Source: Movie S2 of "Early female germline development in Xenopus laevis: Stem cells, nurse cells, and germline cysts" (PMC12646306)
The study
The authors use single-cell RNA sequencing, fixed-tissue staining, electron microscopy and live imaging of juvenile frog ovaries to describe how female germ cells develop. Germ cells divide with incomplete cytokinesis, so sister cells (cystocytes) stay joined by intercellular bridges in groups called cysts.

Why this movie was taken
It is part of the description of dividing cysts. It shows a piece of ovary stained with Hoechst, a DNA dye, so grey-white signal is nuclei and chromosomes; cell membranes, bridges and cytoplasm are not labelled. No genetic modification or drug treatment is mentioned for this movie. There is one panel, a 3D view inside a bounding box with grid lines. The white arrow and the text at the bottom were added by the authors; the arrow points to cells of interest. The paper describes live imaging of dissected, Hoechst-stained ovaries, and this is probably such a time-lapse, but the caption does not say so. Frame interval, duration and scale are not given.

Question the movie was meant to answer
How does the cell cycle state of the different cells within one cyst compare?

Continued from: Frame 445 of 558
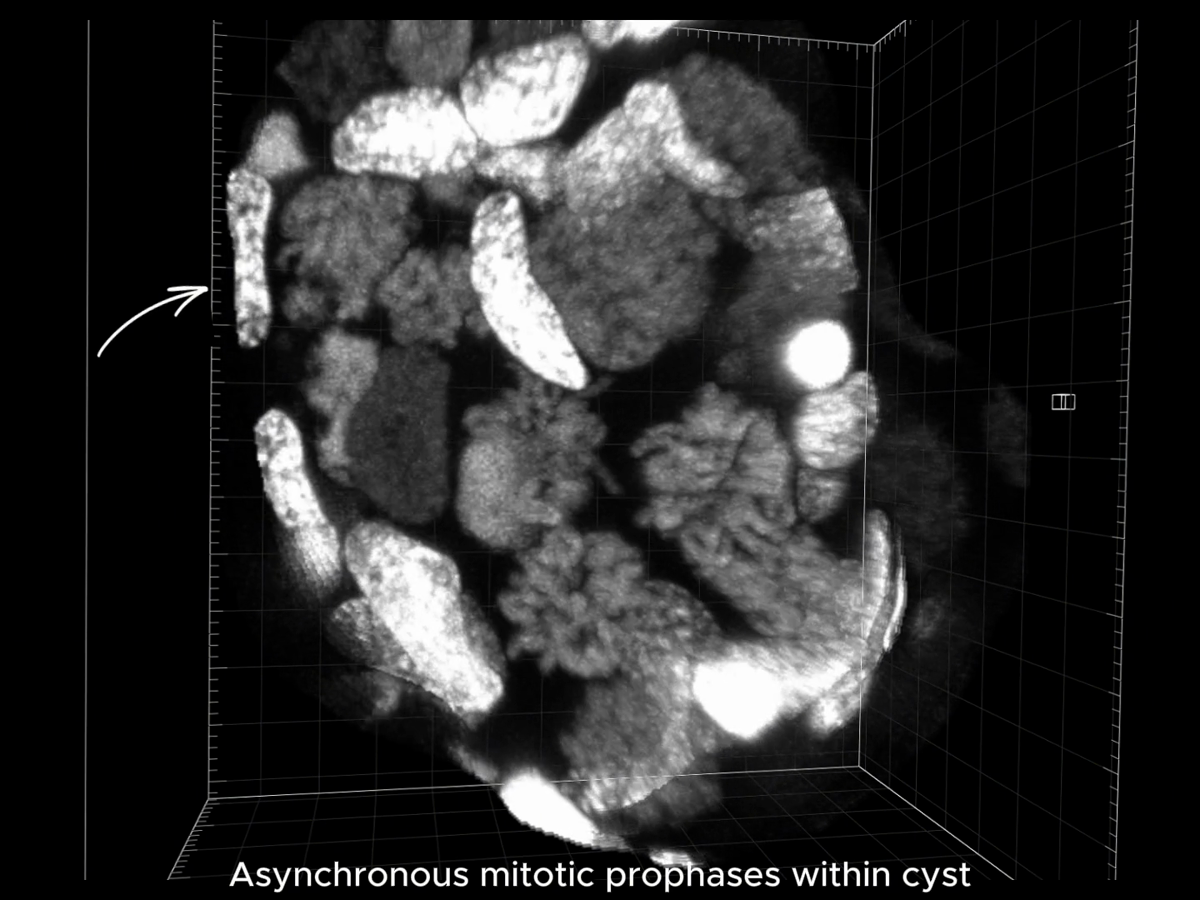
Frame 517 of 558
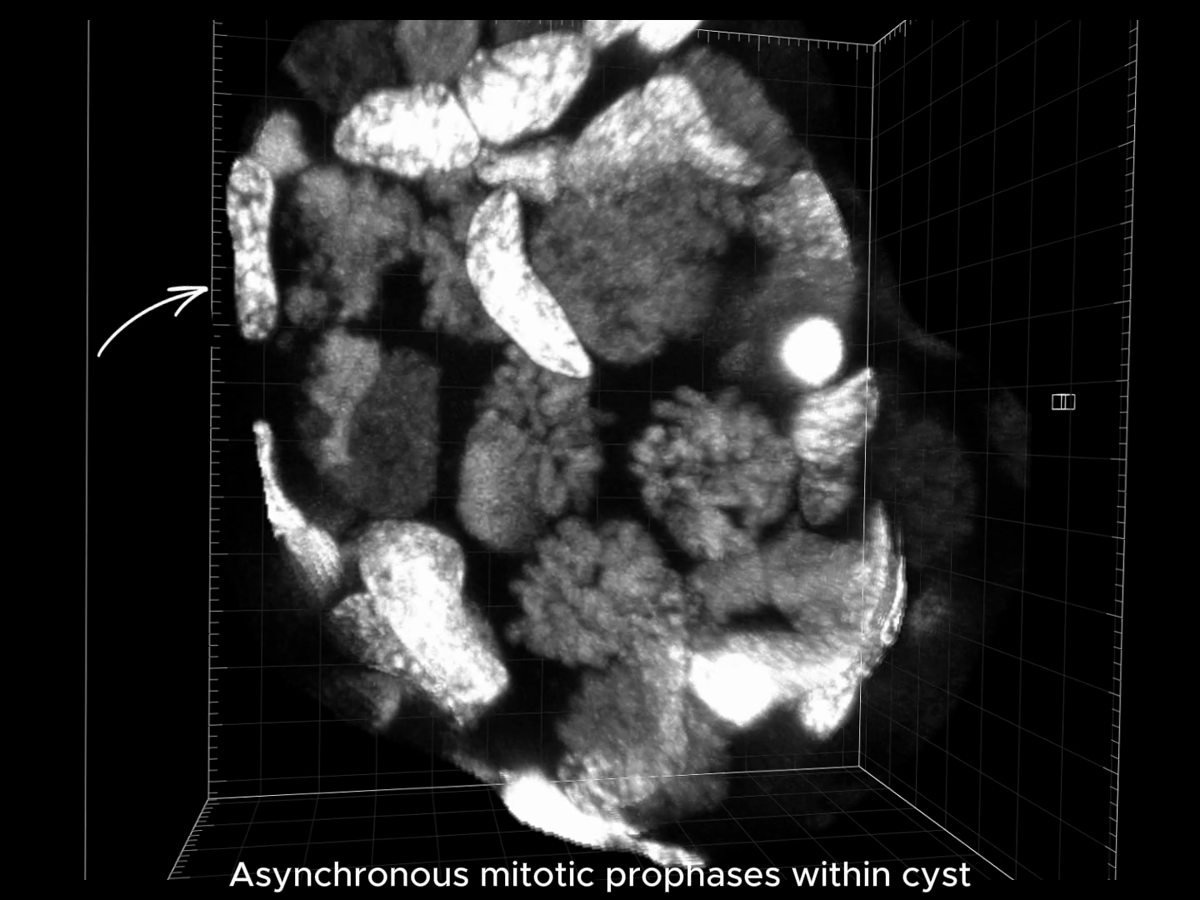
The mitotic sisters are still held before anaphase, and the largest set gathers its chromosomes more tightly. Long arms first stream from it toward the adjoining set, and a dark cleft divides it for several recorded steps; then the arms draw in, the cleft closes and the chromosomes end as a rounded rosette of short, blunt arms. Microtubules are probably collecting the chromosomes while condensin may shorten their arms: in human cells held in mitosis, arms go on shortening and thickening (PMC12592473). Viewing them end-on would also foreshorten them. A gap opens toward the adjoining set, but that set turns hazy rather than forming a matching compact daughter group, so this does not look like anaphase. The set beside the compact round nucleus shows clearer, thick arms.

The arrowed pair stays condensed but crowds up. The partly hidden set shows one long, curved arm early on, then blunt lumps with a small round piece lying apart, and ends as short fingers reaching its ragged neighbour. Its rosette loosens, as the other sets have done, without any return to an interphase nucleus. The large mottled germ nucleus still resolves no separate arms, so its entry into prophase remains unproven.

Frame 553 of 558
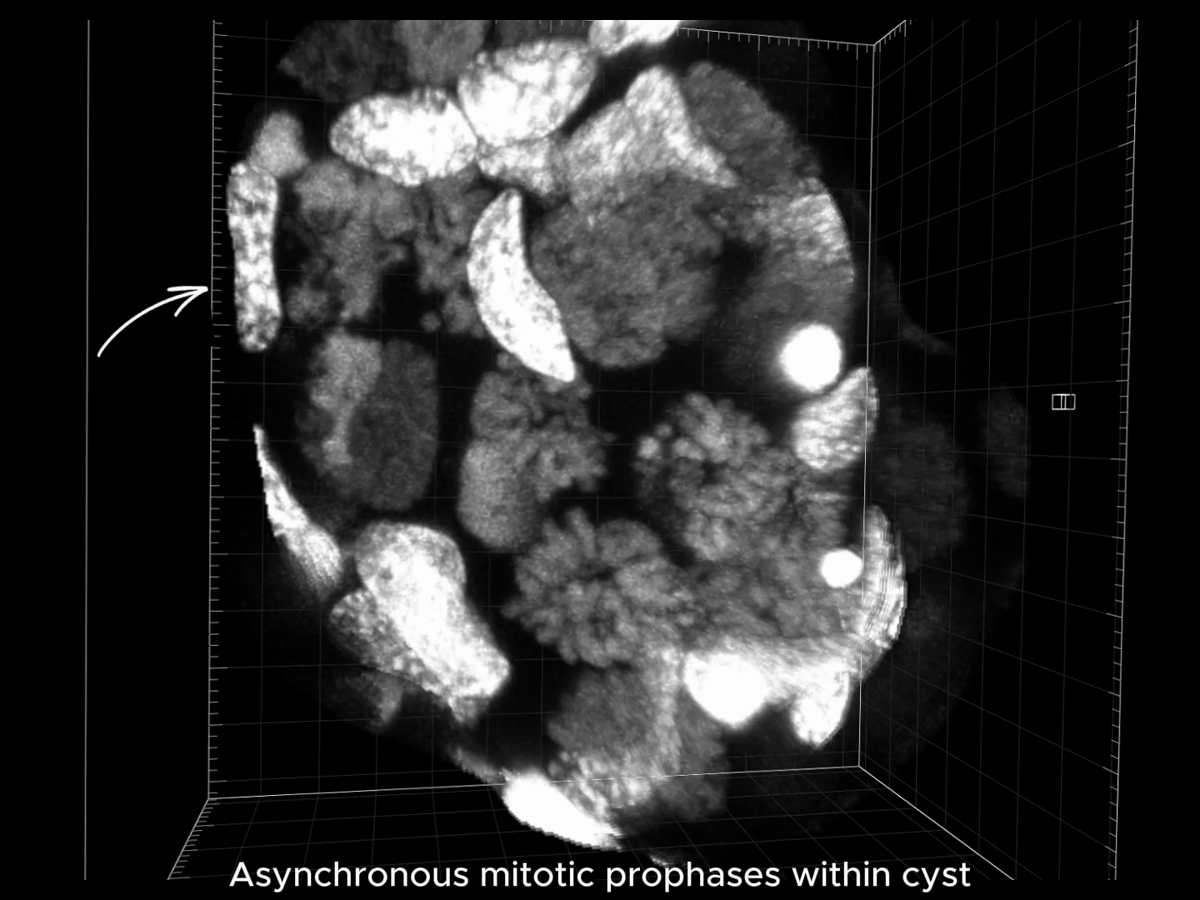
The mitotic germ cells are still before anaphase as the movie nears its end. The largest set keeps its blunt arms but loosens along one side, where a few bright, rounded pieces stand apart, and the gap to the adjoining set closes as that set turns from haze into streaky arms. The gap was therefore temporary, another sign that these are two cells and not one dividing. The set below the compact round nucleus keeps its radial ring. By the arrow, the partly hidden set again shows separate lumps and a small detached piece, while the smooth germ nucleus below stays uncondensed.

The authors call these prophases; slow condensation would delay anaphase just as an unsatisfied checkpoint would, and DNA signal alone cannot separate them. If these cells share a cyst, their staggered entry means that bridges do not enforce strict synchrony.

A small, compact DNA body reappears beside a flattened somatic nucleus and persists. Bodies like it have come and gone there since the start, so it is probably the same one moving in and out of view. Its smooth, intense DNA suggests a dying cell's fragment.

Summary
Germ cells in this juvenile frog ovary divide among brighter somatic nuclei. In cysts, incomplete cytokinesis leaves bridges through which cell-cycle regulators could spread, but Hoechst shows only DNA. The file holds 94 recorded images, most shown for six frames. At frame 1, at least four neighbouring germ cells had resolved chromosome arms, one beside them was granular, and two by the authors' arrow had no arms. The rest then entered mitosis in turn: the granular cell at frames 25–37, the arrowed cell beside the elongated somatic nucleus between about frames 50 and 110, and its neighbour by about frame 133.

After entry, these cells kept condensed chromosomes that fanned out, formed rosettes, turned edge-on and regrouped. Clefts, gaps and stray pieces appeared but closed or were recovered. No set that stayed in view separated sister chromatids; the lowest set became obscured. I read this as late prophase or prometaphase; the authors say prophase. Microtubule forces or an unsatisfied spindle checkpoint are possible explanations, not observations. A smooth germ nucleus between the groups never condensed. Frame interval is unknown, so durations cannot be given.

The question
Largely answered for entry, if these neighbours share a cyst, as the authors' label says. Their cycles are similar but not locked together: three cells condense one after another behind at least four leaders, over roughly the first quarter of the movie, and then all look alike. The order runs from the leading group toward the arrow, which would fit a signal spreading through bridges, but independent clocks would also fit. Mouse female cysts are described as dividing synchronously (PMC12978699), whereas nuclei in human fetal germ-cell syncytia need not share a meiotic stage (PMC10465921), so loose coordination has a parallel. The movie cannot prove shared cytoplasm, separate prophase from prometaphase, or compare anaphase timing, because bridges, envelopes and spindles are unlabelled and no cell visibly divides.

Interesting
1. The leading germ cells stay condensed from frame 1 to the end without anaphase, while chromosomes stray and return (frames 235–259). This could be slow prophase, a checkpoint delay, or arrest caused by Hoechst and light: strong light delays chromosome alignment in human cells (PMC10620154), and a Hoechst-based dye triggers DNA-damage responses (PMC5962532). The lack of anaphase is fairly certain for the sets in view; its cause is not. Tubulin and envelope reporters, lower light doses and checkpoint inhibition would distinguish these.

2. Two smooth, rounded germ-nucleus profiles behind the elongated somatic nucleus (frames 1–103) give way to one broad profile (frames 277 on). Its later mottling is no stronger than that gained by the uncondensed neighbour, so prophase is not supported. A lobed nucleus may be rounding up or turning; the study's Movie S1 shows germ nuclei changing shape during crawling-like movements. Confidence is low. A lamin reporter and single-nucleus tracking in three dimensions would test it.

3. A very bright, smooth DNA body, joined in view to a somatic nucleus at frame 1, rounds up and stands apart from it late in the movie, suggesting chromatin collapse in a dying cell, with moderate confidence. A smaller bright body nearby comes and goes from the first frames, so it is not newly formed. Live caspase reporters with somatic and germ-cell markers would show whether cells die, which type, and whether imaging increases it.

